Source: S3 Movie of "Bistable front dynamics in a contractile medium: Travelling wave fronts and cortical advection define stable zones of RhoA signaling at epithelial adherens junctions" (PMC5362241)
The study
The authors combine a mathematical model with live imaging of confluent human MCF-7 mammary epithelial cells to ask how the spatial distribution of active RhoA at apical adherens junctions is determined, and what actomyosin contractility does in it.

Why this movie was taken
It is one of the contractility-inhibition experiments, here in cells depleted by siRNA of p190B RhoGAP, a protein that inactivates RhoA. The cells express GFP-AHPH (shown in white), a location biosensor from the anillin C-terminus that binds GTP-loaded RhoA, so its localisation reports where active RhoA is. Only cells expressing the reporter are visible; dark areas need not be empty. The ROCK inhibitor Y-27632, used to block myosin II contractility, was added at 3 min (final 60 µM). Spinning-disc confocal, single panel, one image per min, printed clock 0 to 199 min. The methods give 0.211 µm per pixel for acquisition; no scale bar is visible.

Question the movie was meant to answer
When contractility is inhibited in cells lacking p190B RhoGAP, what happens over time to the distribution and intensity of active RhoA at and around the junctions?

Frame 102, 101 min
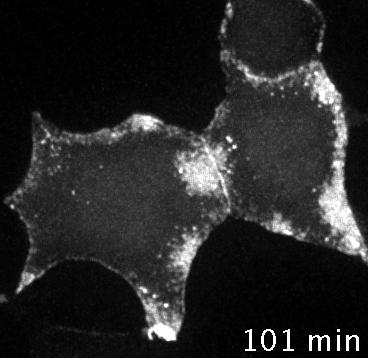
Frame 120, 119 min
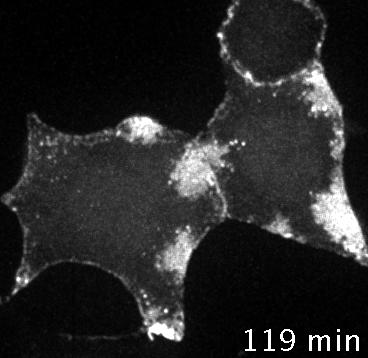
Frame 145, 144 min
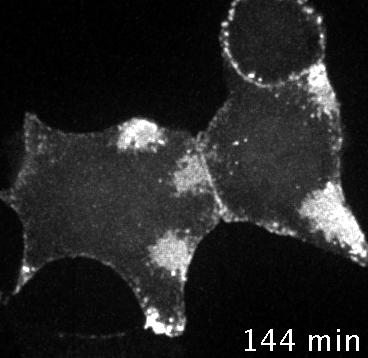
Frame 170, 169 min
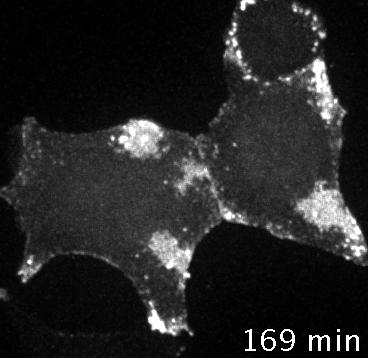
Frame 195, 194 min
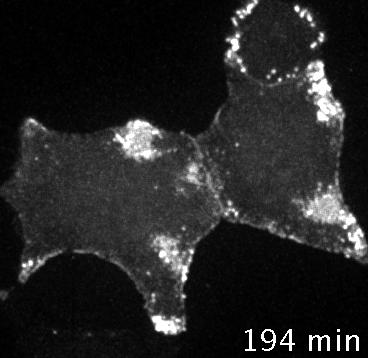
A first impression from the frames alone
Patch margins advance into the cell, then retreat without any known change in treatment. Both patches have a fairly abrupt inner margin that moves inward from 101 to about 144 min, then withdraws and becomes ragged to 199 min. Established theory: in a simple bistable system with fixed parameters an activity front keeps one direction, or stalls when a limited component is depleted. Reversal therefore suggests a changing parameter, such as slow negative feedback, GAP recruitment, activator loss or returning contractility. The dome patch stays dense longer, so the reversal is not uniform. Bleaching and focus drift could mimic part of it.

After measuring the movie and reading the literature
RhoA patches grow, then shrink hours after drug
In one movie of drug-treated human breast cells depleted of a RhoA off-switch, two compact patches of active RhoA grow into the cell and later shrink by about a third, which is real, but a patch in an untreated cell also shrank and the cause is untested.

The main limits come first. This is one knockdown movie with one channel, and no other movie repeats its condition. In the untreated control S1 a bright tip patch also shrinks, by 32% or 51% depending on threshold, over two hours with nearly flat cytoplasm. So shrinkage by itself cannot be credited to the drug or to losing p190B.

Within the movie the rise and fall is real. After the ROCK inhibitor relaxes the cells, active RhoA spreads as a granular band and gathers into compact patches. Both patches the first reader named grow and then shrink: the right cell's from 2020 to 2705 pixels and back to 1756, the left cell's from 1148 to 1618 and back to 1104, with jitter of about 20 pixels. Absolute, cytoplasm-scaled and half-maximum thresholds agree. Of seven regions measured, five lose over 30% of their area, the dome loses 15% and the upper-right patch only 9%, ending at its highest integrated signal. The junction patch falls earlier and further than the two named.

The geometry is less tidy than an inner front running backwards. In both patches the foremost inner edge returns only about 4 pixels. In the right cell the tip advances to about 170 min while the flanks collapse and the outer part granulates; the left patch detaches from the cell edge as it moves inward.

Does reversal imply that a parameter changed? Not by itself. One of three fixed-parameter, mass-conserved simulations made a patch advance and then lose to a larger one. Such competition is published, and actin-feedback models produce oscillating and reflecting fronts. The left cell's early exchange looks like this, but the anticorrelation is not significant. Competition alone also struggles late, when summed signal of the measured patches falls in both large cells. A slow loss of RhoA activation is therefore reasonable for these two cells, but the third, round cell's signal rises and only one of six patch pairs shows a significant shared time course. GAP, GEF, cell health, imaging stress and membrane folding all remain untested.

The paper reports broadening then fading in drug-treated controls and models it in Fig 8; for the knockdown it says the zone 'persisted', and it does not plot this movie. Figs 1 and 9 add nothing on it. What remains is a modest unreported qualification of 'persisted'. Knockdown cells with and without drug, followed beyond three hours with membrane and GAP markers, would decide it.

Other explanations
(a) Competition for a shared pool at fixed parameters. For: in the left cell P3 falls 248->132k while P4 rises 30->167k and P2 106->165k (indices 90-140); 1 of 3 two-patch 2D wave-pinning simulations gave advance (160->373) then retreat (to 0) with no parameter change. Against: P3-P4 r -0.32 (shift p 0.34) and P2-P3 r -0.28 (p 0.45) are not significant; late summed falls are uncompensated by the measured patches. Contributing ~35%, alone ~15%.
(b) The paper's Fig 8 response, one step then broadening and inactivation. In my monostable reduced runs absolute contours advance and retreat at fixed parameters, but half-maximum width keeps growing and the peak falls from the start; data differ in both. My two Fig 8-like runs re-expanded, so I did not reproduce the figure. ~10%.
(c) Bleaching, focus, local height: flat cytoplasm and diverging patches in the same frames argue against a global artefact, but S1's similar decline leaves illumination or imaging stress as a real rival. ~20%.
(d) Folded membrane or reporter clustering: untestable without a membrane marker; late granules in P1 (texture 0.087->0.139) and the round cell's beads fit. ~20%.
(e) Returning contractility: washout S4 ends in tight rims, not detached ragged patches. ~7%.
Percentages overlap because rivals can act together.

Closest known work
Nearest: PMC5362241 (opened), same movie and biosensor; broaden-then-fade in drug-treated controls and Fig 8. Left as new: only the description that in this knockdown movie the zone becomes patches of which 5 of 7 measured regions later lose over 30% of area, a qualification of 'persisted'. PMC5916526 and PMC8116050 (passages opened): Rho-GTPase clusters compete for a pool and the loser shrinks at fixed parameters; theory and yeast, not epithelial RhoA. PMC7929972 (passages opened): wave pinning with F-actin feedback gives oscillating fronts and reflecting waves; theory. PMC11378911 (passages opened): Y-27632 gives a slow, persistent Rho rise in endothelial cells, with NM2 as slow negative feedback; no patch retreat in the passages read. PMC5629210 (passages opened): SRGAP1 antagonises junctional RhoA seen with GFP-AHPH, so another GAP can act at junctions; Caco-2. PMC10659369: abstract opening only, not opened; RhoGEF/RhoGAP availability and cortical patterning in Drosophila.

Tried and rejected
Withdrawn from my first draft: that S1 shows no comparable shrinkage (the matched cytoplasm-scaled measure shows it does); that the decline is cell-wide in all cells (the round cell rises); that positive correlations between patches support a shared cause (only 1 of 6 pairs passes circular shift). Single-line front tracking was unreliable for P2 and P3; replaced by area, extents and rays. P1 half-maximum rays at frames 190-196 are inconsistent with the absolute ones (30-35 against 5 px) and are not used. Global bleaching in the main movie judged unlikely. Competition as sole cause disfavoured. 2 of 3 wave-pinning starts and a 1D two-patch run gave no advance-then-retreat: an existence proof, not a fit.

